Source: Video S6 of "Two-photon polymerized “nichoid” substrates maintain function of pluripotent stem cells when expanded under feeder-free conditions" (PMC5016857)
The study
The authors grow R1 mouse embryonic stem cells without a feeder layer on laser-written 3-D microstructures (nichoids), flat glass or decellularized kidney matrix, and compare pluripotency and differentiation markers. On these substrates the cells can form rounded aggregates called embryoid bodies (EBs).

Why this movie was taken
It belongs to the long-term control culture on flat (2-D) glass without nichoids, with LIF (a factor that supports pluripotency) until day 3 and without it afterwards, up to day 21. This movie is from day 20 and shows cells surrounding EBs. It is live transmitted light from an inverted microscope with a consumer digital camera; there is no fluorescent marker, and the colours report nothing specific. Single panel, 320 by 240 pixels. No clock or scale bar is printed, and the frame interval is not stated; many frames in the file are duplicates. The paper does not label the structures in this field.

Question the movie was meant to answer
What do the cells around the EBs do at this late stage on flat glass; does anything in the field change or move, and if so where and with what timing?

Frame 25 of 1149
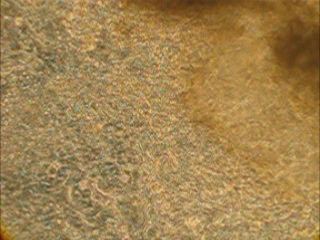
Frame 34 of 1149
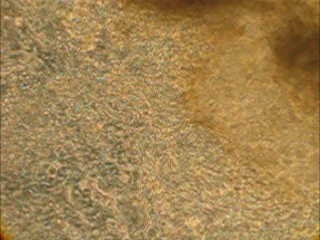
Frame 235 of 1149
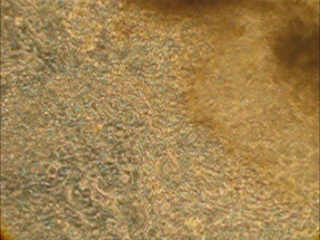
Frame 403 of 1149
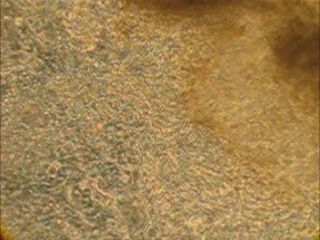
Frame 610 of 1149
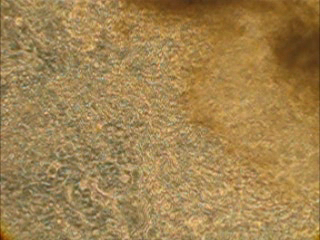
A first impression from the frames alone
Two contracting zones fire in a fixed order, with a delay that is a sizeable part of the cycle. The earlier motion reading found the fold zone leading in all 34 beats by about three frames, roughly 8% of a cycle, with the tissue between drawn first one way and then the other. The kymograph confirms one regular beat train, but a single line cannot confirm the order. A constant order suggests one-to-one driving of the second zone by the first. Electrical spread through a confluent cardiac sheet is usually fast compared with a beat, so a delay of this size would be notable if the zones are close together. It could mean a narrow or poorly coupled bridge, stretch triggering, or slower shortening in the second zone after simultaneous excitation. Duplicate frames limit the timing, since the lag may be only one or two truly distinct images.

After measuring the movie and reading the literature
Two beating patches fire in fixed order
In one film of a mouse stem-cell culture that has begun to beat, two neighbouring patches contract one after the other in the same order on 34 of 34 beats, with a delay of nearly a tenth of the beat cycle; why they are delayed was not tested.

What was not tested comes first. There is no voltage or calcium signal, and no block or cut, so the cause of the delay is unknown.

What is seen is firm. The culture holds beating, presumably cardiac, tissue beside the embryoid bodies. Kept frames contain no near-duplicates. I turned motion into local shortening, so passive dragging is not taken for contraction. Two patches appear, with a stretched strip between. The upper follows the lower on 34 of 34 beats by 1.6 ± 0.3 kept frames (3.2 file frames, 9.5% of the cycle); the order never reverses. Raw intensity gives 1.54 ± 0.32, 34 of 34, while halves of the upper patch differ by only 0.08. The strip is pulled down, then up, in 34 of 34.

The lag is already there at 20% rise, with matched rise times, which argues against slow shortening after simultaneous onset. Timing jumps at the gap: 1.55 kept frames over 32 px, against 0.50 and 0.17 per 35 px inside the patches. Beat intervals of the patches correlate at 0.94, so they are coupled. The likeliest cause, inferred at about 65%, is one excitation crossing weakly coupled tissue. A third source, unequal contraction latency (known in human iPSC sheets) or stretch triggering remain open; "lower drives upper" is not shown.

Against a simple reading: the lag varies more than frame sampling predicts (0.31 vs 0.07) and drifts from 1.48 to 1.69. If the scale bar of Fig. 5c and 15 images per second apply, about 60 micrometres costs about 0.1 s, far longer than the 1-11 ms measured across one or two fibroblasts. Both conversions are assumptions.

Of four other movies, two show a separate patch with fixed order: MOESM4 (38 of 38, later) and MOESM3 (28 of 28, earlier), the latter missed in my first version. MOESM2 is unclear (37 of 43, scattered). MOESM5 is nearly simultaneous, which shows that the method does not invent delays.

The paper reports beating and 42 beats per minute from one grey-level line, without order or delay in the text and figures I opened; Figure S1 is unrelated.

Verdict: a real and apparently unreported timing pattern, counted in three of five movies of one study, of a familiar kind: beating patches joined by a slow link of unknown nature.

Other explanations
1. Third source, outside the field or focal plane, reaching both patches by unequal paths: about 15%. FOR: fits every timing result; two small patches follow later still. AGAINST: none seen; the faint right-hand path is too noisy.

2. Near-simultaneous excitation with different excitation-contraction latency: about 11%. FOR: a check. AGAINST: matched rise time and width; lag about half the twitch width.

3. Stretch triggering: about 8%. FOR: the strip is pulled first in 34/34; slight pre-lengthening of the upper patch (-0.0028 vs -0.0010); the delay is long for a short bridge. AGAINST: passive tissue would show the same pull.

4. Independent pacemakers: under 1%. Intervals correlate 0.94; order 34/34.

5. Artefact: about 1%. No kept duplicates, raw intensity agrees, MOESM5 near-simultaneous by the same method.

6. Slower shortening after simultaneous onset: not supported; 20% rise is already 1.68 kept frames late.

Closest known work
Nearest opened: PMC3123623. Cardiomyocytes joined by one or two fibroblasts stay synchronised with a delay of about 0.7-6 ms (one) or 11 ms (two), against under 0.1 ms direct. Same: delayed one-to-one coupling across a link. Differs: engineered chip, electrical recording, known scale, much shorter delay. Left as new: only that such patch pairs with fixed order occur in these spontaneous mouse ES outgrowths.

PMC7511828 (opened): hiPSC sheets by motion vectors plus electrodes; contraction order can differ from electrical order.
PMC517946 (opened): rat cardiac cells joined by microchannels synchronise; no lag in the passages read.
PMC5299411 (opened): mESC cardiac patches with fibroblasts conduct at about 5-10 cm/s.

Not opened, search hits only: PMC8178324, PMC5081362, PMC4700458. From memory, untested: electrode-array reports of delay and failure in long-term mESC cardiac cultures; not found by search.

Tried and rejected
Displacement alone as timing signal (non-local; replaced by shortening). Lag against preceding interval: none. A single smooth wave: 76% of variance, worse than wave plus step. Sampling as the only source of lag scatter: rejected, 0.07 vs 0.31. My first MOESM4 beat detection failed on drift and was redone. My first statement that MOESM3 had no clear second patch was wrong.

